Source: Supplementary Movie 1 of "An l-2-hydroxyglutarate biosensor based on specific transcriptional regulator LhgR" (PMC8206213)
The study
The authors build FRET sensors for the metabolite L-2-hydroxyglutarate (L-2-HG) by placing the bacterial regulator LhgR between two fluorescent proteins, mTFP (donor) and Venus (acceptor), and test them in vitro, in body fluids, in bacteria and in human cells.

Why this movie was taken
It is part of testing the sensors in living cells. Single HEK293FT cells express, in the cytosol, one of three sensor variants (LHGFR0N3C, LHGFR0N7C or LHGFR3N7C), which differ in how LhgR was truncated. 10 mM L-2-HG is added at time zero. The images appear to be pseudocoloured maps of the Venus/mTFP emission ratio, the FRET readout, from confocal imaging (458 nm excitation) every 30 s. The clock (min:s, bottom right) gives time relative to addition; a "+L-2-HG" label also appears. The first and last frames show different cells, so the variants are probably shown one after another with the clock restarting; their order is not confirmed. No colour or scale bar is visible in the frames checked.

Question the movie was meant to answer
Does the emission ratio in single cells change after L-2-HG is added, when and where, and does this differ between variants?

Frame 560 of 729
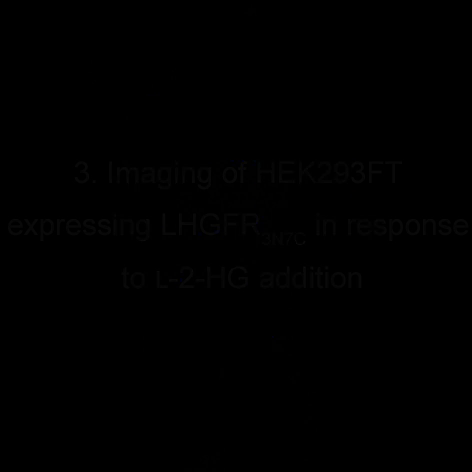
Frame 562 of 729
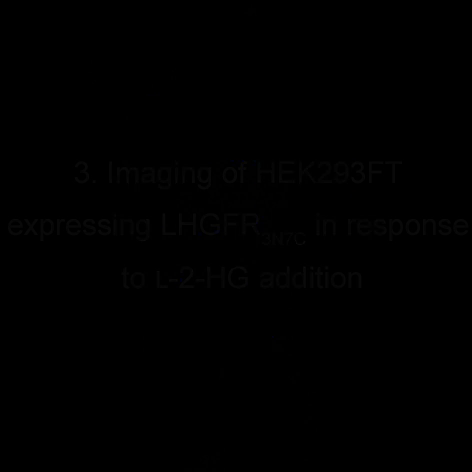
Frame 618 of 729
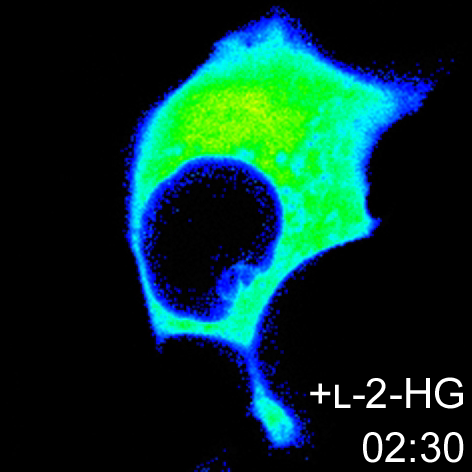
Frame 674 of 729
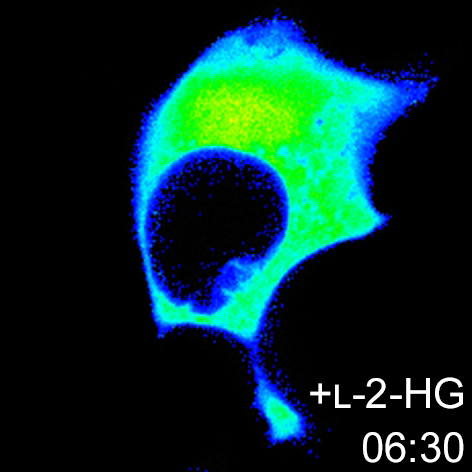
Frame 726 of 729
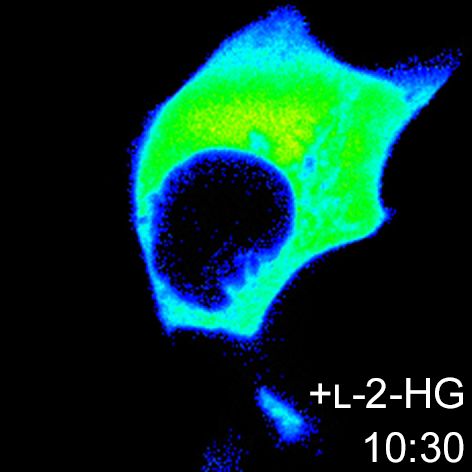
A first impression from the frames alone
Tail stalk disappears in the same minute that the opposite flank refills and the corner starts to extend. Seen: at 06:30-07:00 (frames 667-679) the stalk is still faintly continuous and the flank has a broad low-signal border. By 08:00 (frame 691) the stalk is below detection, the bead is dimmer and narrower, the flank border is thin, and the upper-right corner begins to lengthen, continuing to 09:30. The notes treat these as separate changes. Established: in migrating cells, release of a rear attachment can be followed by forward flow and protrusion. Inference: tail failure may have relaxed tension and let cytosol fill the flank, so the late rise would be mechanical rather than ligand binding. A single focus step could also change all of these regions together.

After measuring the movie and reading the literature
Vanishing cell tail is a display effect
In one control cell a thin tail seems to vanish just as the far side fills in, but the paper's separate colour channels still show the tail at that time, and the far side had already filled once while the tail was plainly intact.

First, what cannot be settled: there is no z-stack, membrane marker, laser cut or raw-channel file, so the cause of the flank change is untested. My focus tests did not support a focus step, and the shared border change is absent in the other two cells of the movie. Everything below concerns one cell.

That cell carries LHGFR3N7C, the control sensor that does not respond to L-2-HG. In the ratio movie its tail fades from 06:30 and looks broken at 07:30-08:00: the weakest row falls from 0.27 to 0.03 on my colour scale. Over the same interval the far flank's low-signal border narrows from 20.9 to 10.4 pixels and the upper-right corner begins to lengthen. The first reader's timing is right for the pseudocolour map.

The tail, however, has not gone. Supplementary Fig. 18a shows this cell's separate channels, and at 8 min both mTFP and Venus contain a faint continuous stalk, while the ratio panel shows a gap. The movie itself keeps sparse coloured pixels in 19 of 20 stalk rows at 08:00, against none in background boxes. The apparent break is therefore a dim, thinning stalk dropping under a display floor. A true break after 8 min remains possible; the corridor keeps weakening.

Nor does filling need tail loss. The flank had already filled once, from 28.7 to 11.4 pixels between -01:00 and 03:00, starting before L-2-HG and with the stalk plainly visible, then receded. So one of two fillings lacks the proposed trigger, which meets part of the reader's refutation condition.

Other regions move with the flank. The left border and an apparently unconnected bottom patch rise, fall and rise on the same schedule, with step correlations of -0.79 and -0.70 against border width. This points to a shared cause. Ordinary slow translocation and reshaping is my first choice (about 50%), because nucleus and edges shift steadily from the start. A focus or height change is next (about 35%), but texture and perinuclear level show no step at 06:30, and the nuclear edge softened too early. Tail release keeps about 7%: the stalk and flank still correlate at 0.52 after removing the other two regions, although nothing leads.

The reader's side remark stands: the late rise is not ligand binding, since the sensor is insensitive and the paper's own region is nearly flat.

The paper shows these images without discussing tail or flank. False structure at thin, dim edges of ratio images is already documented (PMC8418531). What remains is one cautionary example, and no new mechanism.

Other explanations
1. Tail failure releases tension and cytosol fills the flank (reader), about 7%. For: same-minute coincidence; lag-0 stalk-flank correlation 0.70, 0.52 after regressing out left border and bottom patch. Against: stalk still present at 8 min, when the flank is already half refilled; the earlier filling had an intact stalk (1 of 2 fillings lacks tail loss); no lead of stalk over flank at 30 s sampling. Progressive softening of the tail, without a break, is not excluded.
2. Ordinary migration/contraction cycle, about 50%. For: nucleus, left edge and flank edge move the same way from -01:00; edge advances about 15 px after 06:30. Against: does not by itself explain the bottom patch, unless that is a neighbour creeping in (it moves right as it grows).
3. Focus or height change, about 35%; evidence as above, mostly indirect.
4. Ligand binding, about 1%. Filling starts before addition; 3N7C is the insensitive control; the paper's region changes about 1-2%.
5. Compression or splicing: not the cause; the trend spans many distinct images.

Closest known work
Nearest opened: PMC8418531 (passages): noise and background subtraction make false ratio gradients at thin cell edges in biosensor images. Same: thin, dim regions mislead in ratio maps. Differs: not about a display cut-off making a structure look severed. What is left as new is only this one example; no new biology.
PMC8206213: source paper, opened; shows the raw channels.
Abstracts only, not opened: PMC6863396 (membrane tension and rear retraction in 3D matrix), PMC5863766 (rear- versus front-driven migration), PMC4900667 (membrane tension limits actin assembly in neutrophils). They make the reader's mechanism plausible but do not test it here.

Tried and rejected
Lead-lag test from -4 to +4 samples: association only at lag 0, so no order. Nuclear speck count as a background readout: no relation. Top lamella as a brightness control: no covariation. Texture and edge sharpness as focus proxies: no change at 06:30 that supports focus; top nuclear edge softened earlier. Left-right border covariance in the two other cells: absent. Bottom-patch centroid as drift marker: sparse and moving. Not possible: z-stack, membrane marker, laser cut, numerical raw channels.

